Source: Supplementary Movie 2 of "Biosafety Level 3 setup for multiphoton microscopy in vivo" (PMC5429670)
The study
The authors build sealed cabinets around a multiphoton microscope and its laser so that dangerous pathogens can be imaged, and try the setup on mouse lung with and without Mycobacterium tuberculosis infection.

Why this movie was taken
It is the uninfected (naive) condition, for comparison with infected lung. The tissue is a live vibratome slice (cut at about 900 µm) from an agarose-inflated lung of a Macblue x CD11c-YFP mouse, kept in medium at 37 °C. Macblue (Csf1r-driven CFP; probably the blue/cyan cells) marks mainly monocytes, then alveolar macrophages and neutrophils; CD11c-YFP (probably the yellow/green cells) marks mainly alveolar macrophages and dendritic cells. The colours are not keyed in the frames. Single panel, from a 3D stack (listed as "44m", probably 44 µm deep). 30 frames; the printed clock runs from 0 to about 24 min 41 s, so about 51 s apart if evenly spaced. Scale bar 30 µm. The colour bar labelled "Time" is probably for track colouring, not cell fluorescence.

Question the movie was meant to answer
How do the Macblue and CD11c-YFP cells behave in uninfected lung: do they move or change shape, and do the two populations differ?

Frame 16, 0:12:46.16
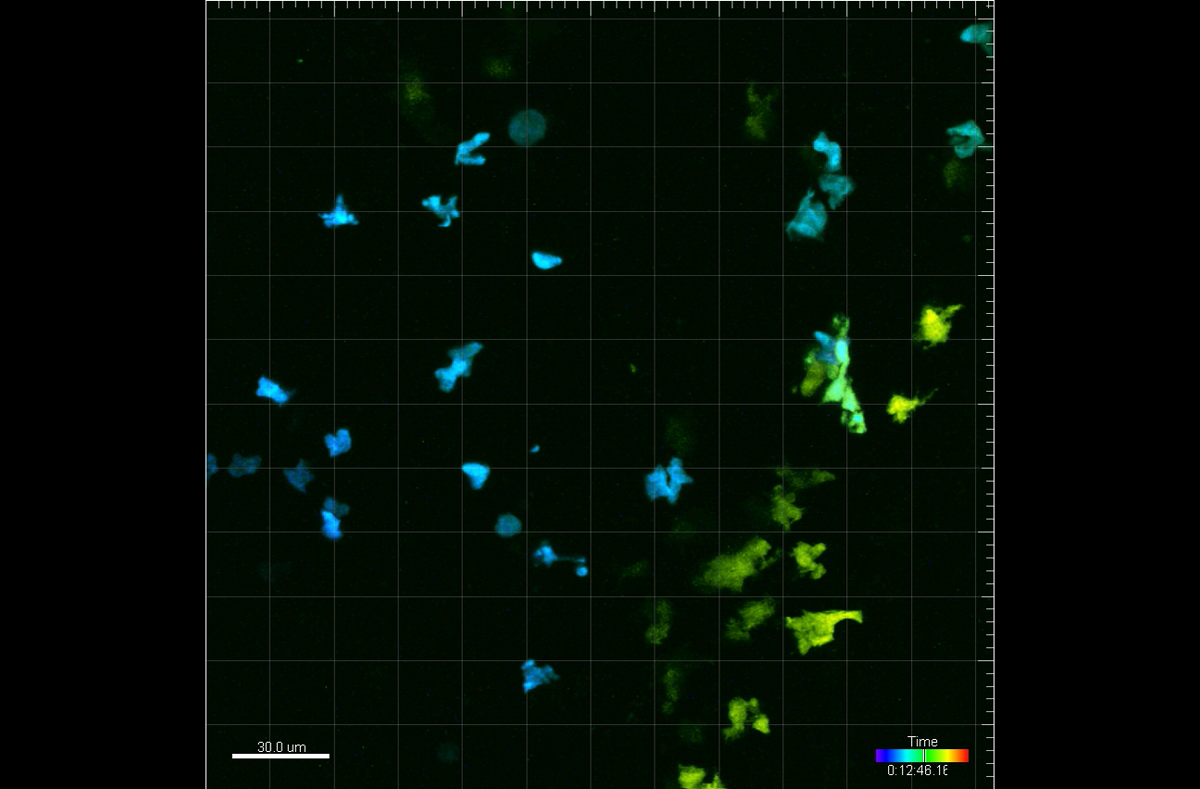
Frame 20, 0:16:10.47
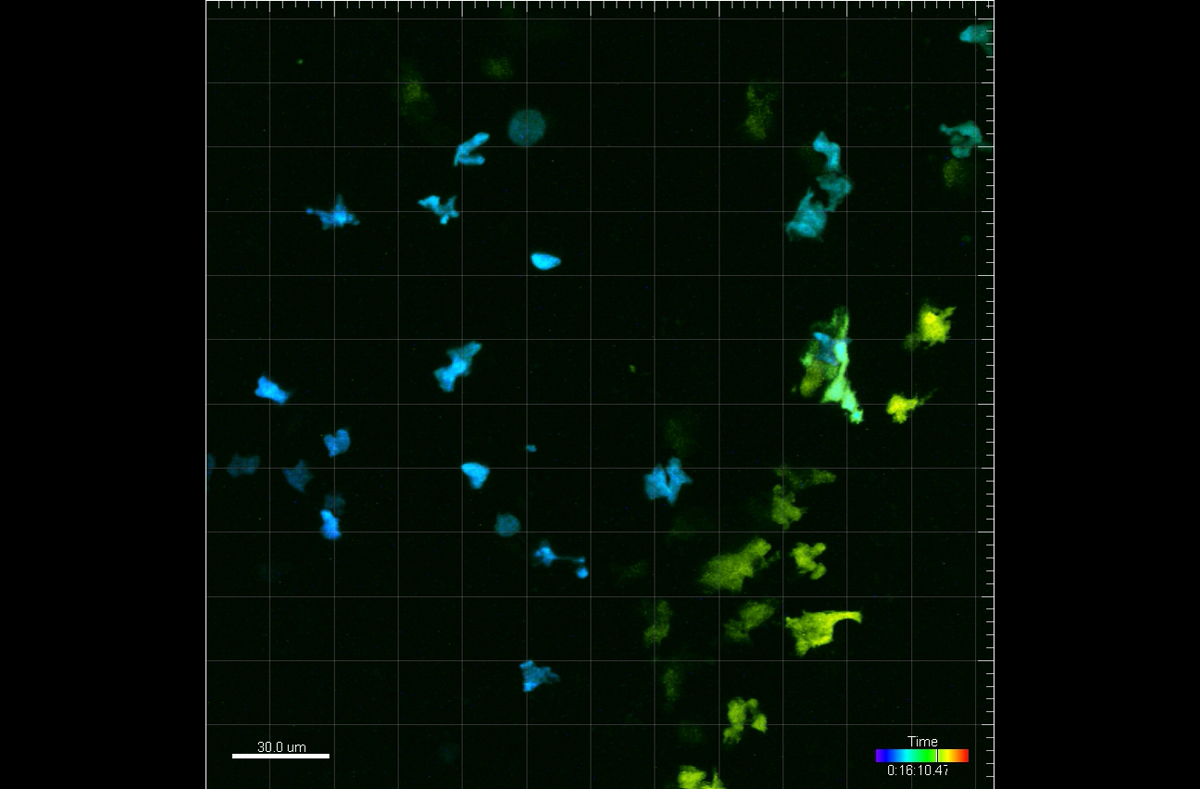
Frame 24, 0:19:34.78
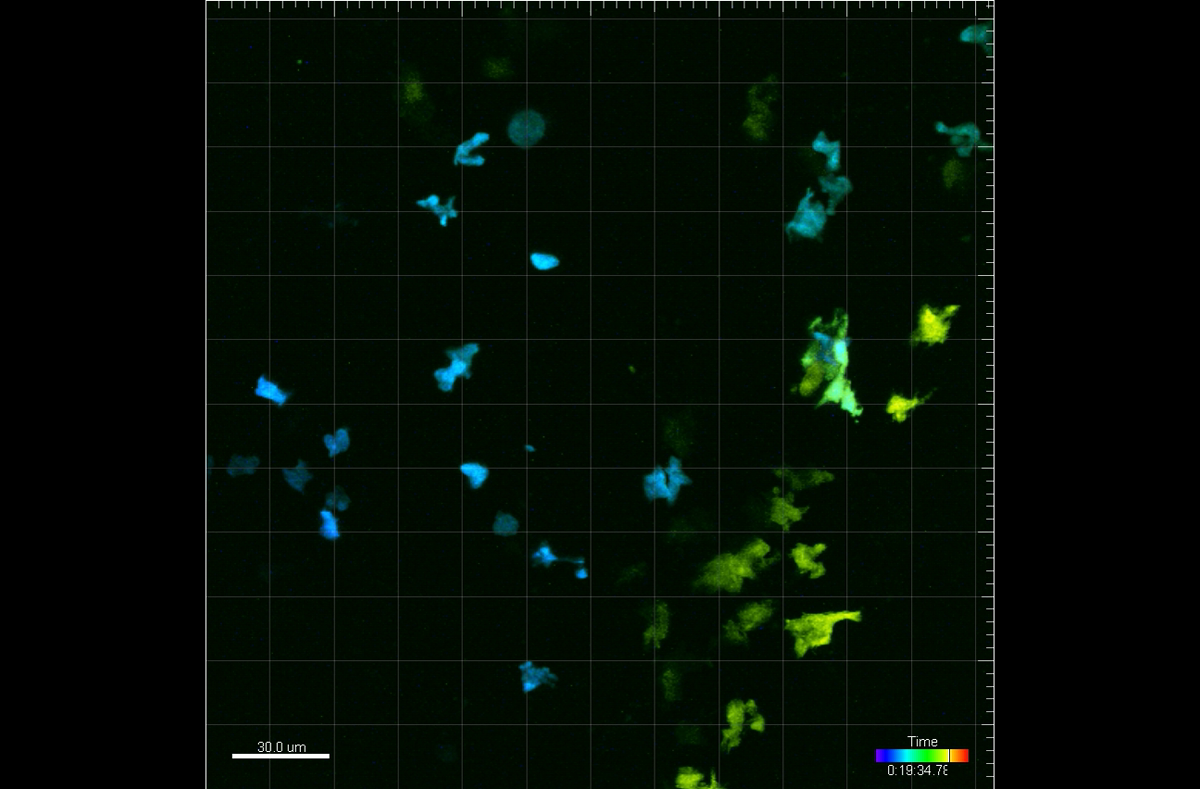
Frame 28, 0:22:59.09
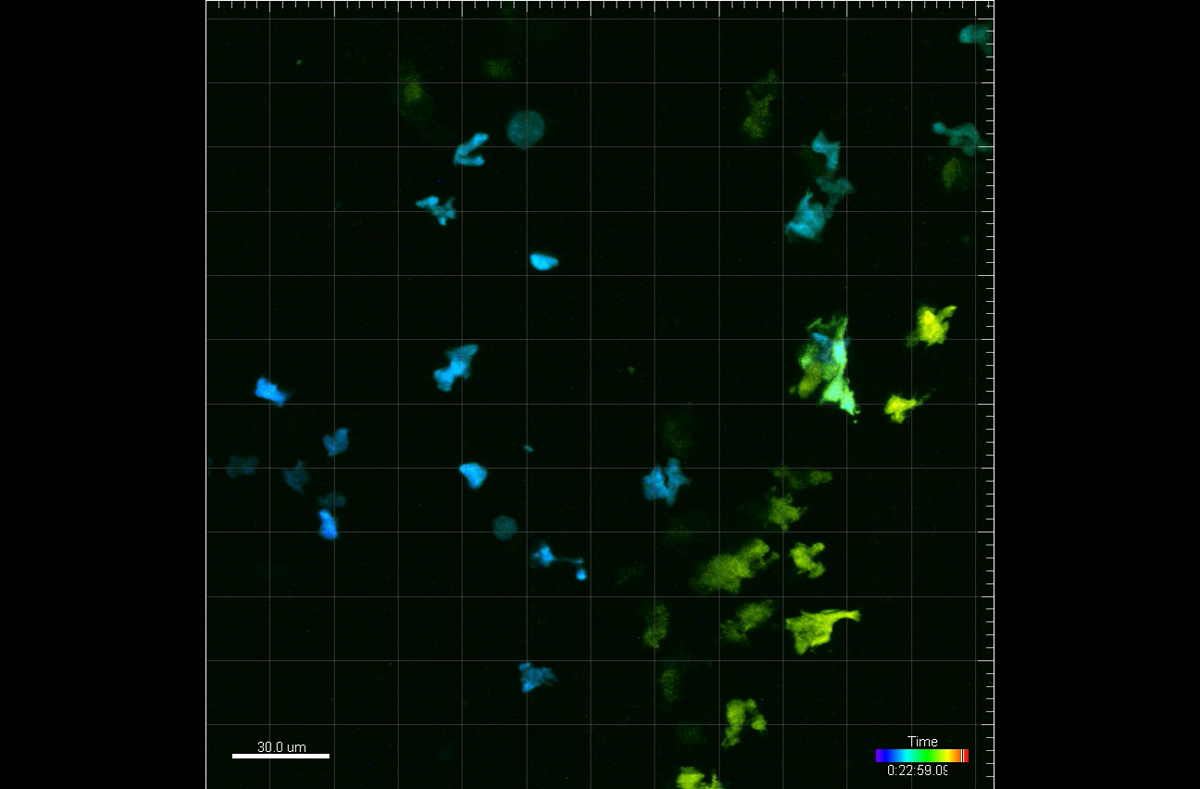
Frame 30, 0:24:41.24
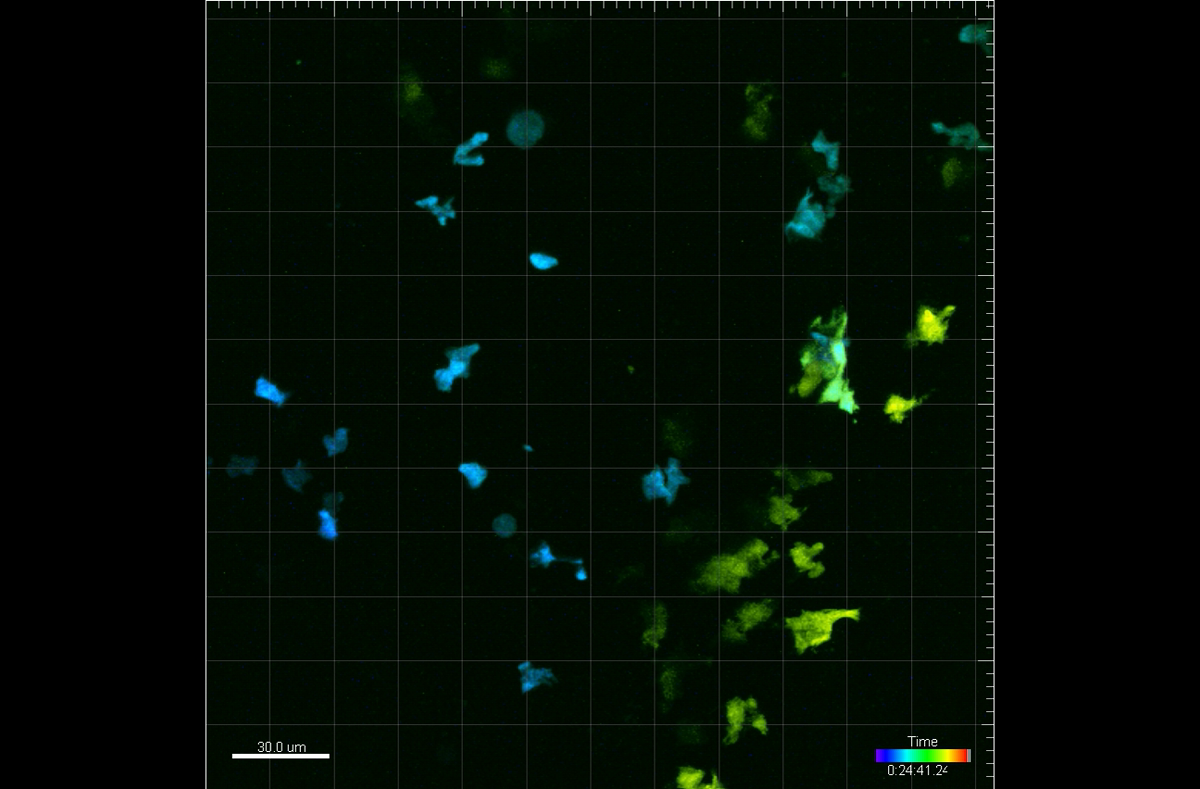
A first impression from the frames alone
A Macblue cell grows an arm, then loses nearly all its CFP at once while keeping its outline. Seen: the cell barely changes until about frame 16, then extends an arm of about 5 µm while dimming. Between frames 22 and 23 the body and arm dim together in place. Only faint specks remain by frame 24 and it does not return. The nearby central star stays bright, so a global focus shift or general bleaching does not explain it. Known: soluble cytoplasmic CFP escapes quickly through a ruptured membrane. Inference: a lytic event, perhaps caused by laser or slicing stress, preceded by a protrusive phase. Leak may have begun during arm growth, since dimming starts before the collapse. It is a single cell, and exit in depth remains possible.

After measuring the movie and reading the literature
A lung immune cell abruptly loses its fluorescence
In a slice of uninfected mouse lung, one of 22 blue-labelled immune cells or cell clusters grows a short arm over about five minutes and then, within about two minutes, loses almost all its fluorescent protein from every part at once, most likely because its membrane broke, although no test for membrane damage was made.

What cannot be tested comes first: the file has no death dye, no membrane label and no z planes. Lysis below is inferred from the manner of signal loss.

Uninfected lung is the quiet condition of this study, and most Macblue cells here hardly move. One star-shaped cell at upper left does. From frame 16 to 22 it pushes out an arm of about 5.6 um while its other edge stays put. The tip looks rounded. The cell also dims and covers about 13% more area. Its green signal then falls from 0.58 of the starting value to 0.29 and 0.06 in two successive frames and does not return. Of 22 CFP-bright objects only this one collapses; the other 21 keep at least 0.84.

All parts fall together, arm included, and frame 23 is a dim copy of frame 22 (correlation 0.94). I compared this with cells that simply move. Two frames on, the quarters of five abrupt-loss cells differ by at most 0.22, while 11 crawling or shape-changing cells differ by at least 0.32. The groups were chosen by eye and the crawlers move mainly sideways, so this supports lysis without excluding exit in depth. Three fixed specks remain, well above background. Against lysis stand the absence of a halo, a 12% fall in edge sharpness and an unexplained colour shift in the remnant. I put lysis at 85% and exit in depth at 10%.

Abrupt in-place loss also occurs in two of three sister movies: three cells in Movie 1, one in Movie 4, none in Movie 3. Movie 1 was disturbed by airflow. None of these four grows an arm first, so the link between arm and loss rests on one cell. The claim that leak had begun is also weak: this cell dimmed most, to 0.62, but survivors reached 0.67 to 0.74.

The source paper measures motility and does not mention death or signal loss. Its naive figure and Movie 2 still show the cell intact. Sudden loss of cytosolic GFP, with rounded membrane extrusions, is known from pyroptotic macrophages in culture, and sudden rupture with blebs too. What is new is only the setting and the single arm, which may be a bleb or a true protrusion. The cause, whether laser, slicing, lack of oxygen or regulated death, is untested. The practical point is modest: cells can be lost during tracking in these slices. A membrane-impermeant dye with a laser-dose series would settle it.

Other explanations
1. Exit in depth, about 10%. For: projection hides z; sharpness falls about 12%; no halo. Against: 44 um stack with 1 um planes, even loss of all parts, residual specks.
2. Photobleaching, about 2%. For: many Macblue cells dim slowly. Against: a tenfold drop in two frames in 1 of 22 objects.
3. Focus, stage or display change, about 1%. Against: the other 21 objects keep 0.84 or more.
4. Quenching or uptake by an unlabelled cell, about 2%. Against: speed and evenness; no compact bright body remains.
Within lysis, laser or slicing injury versus regulated death is undecided. Movie 1 was agitated by 90 Pa airflow, so its three cases are weaker than Movie 4's.

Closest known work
Nearest: PMC5682879 (opened at passages). Cultured mouse macrophages in pyroptosis lose cytosolic GFP and tdTomato precipitously, 4-5 min after dye entry; movement stops and rounded membrane extrusions appear. Same: sudden loss of soluble fluorescent protein in single myeloid cells. Differs: culture, defined trigger, dye. What is left as new here: only the setting (one cell in a naive lung slice) and an arm that grows until frame 22.
PMC6294780 (opened at passages): pyroptotic macrophages swell, then rupture suddenly with blebs and release proteins. Culture only.
PMC5350509 (opened at passages): infected human macrophages become leaky but keep their shape; relevant to the Movie 4 cell only.
PMC4208781, PMC4128758 (search listings only): photodamage in multiphoton imaging.
PMC4138162 (search listing only): Macblue reporter.
No paper found describing this event in naive lung slices (searches).

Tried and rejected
- First arm box missed the arm; replaced by a mask from frame 22.
- Halo of released CFP: none.
- Scan-direction trend inside frame 23: none; rows 0.42-0.58.
- Early dimming as a unique predictor of collapse: rejected; four survivors dim to 0.67-0.74 against 0.62.
- Arm growth as a regular forerunner: rejected; 0 of the 4 other abrupt-loss cells.
- Most detector hits in Movies 3 and 4 were crawling or shape-changing cells. Movie 1 hit at (634,444) was lost unevenly and not counted.
- Direct test of exit in depth: impossible without z planes.

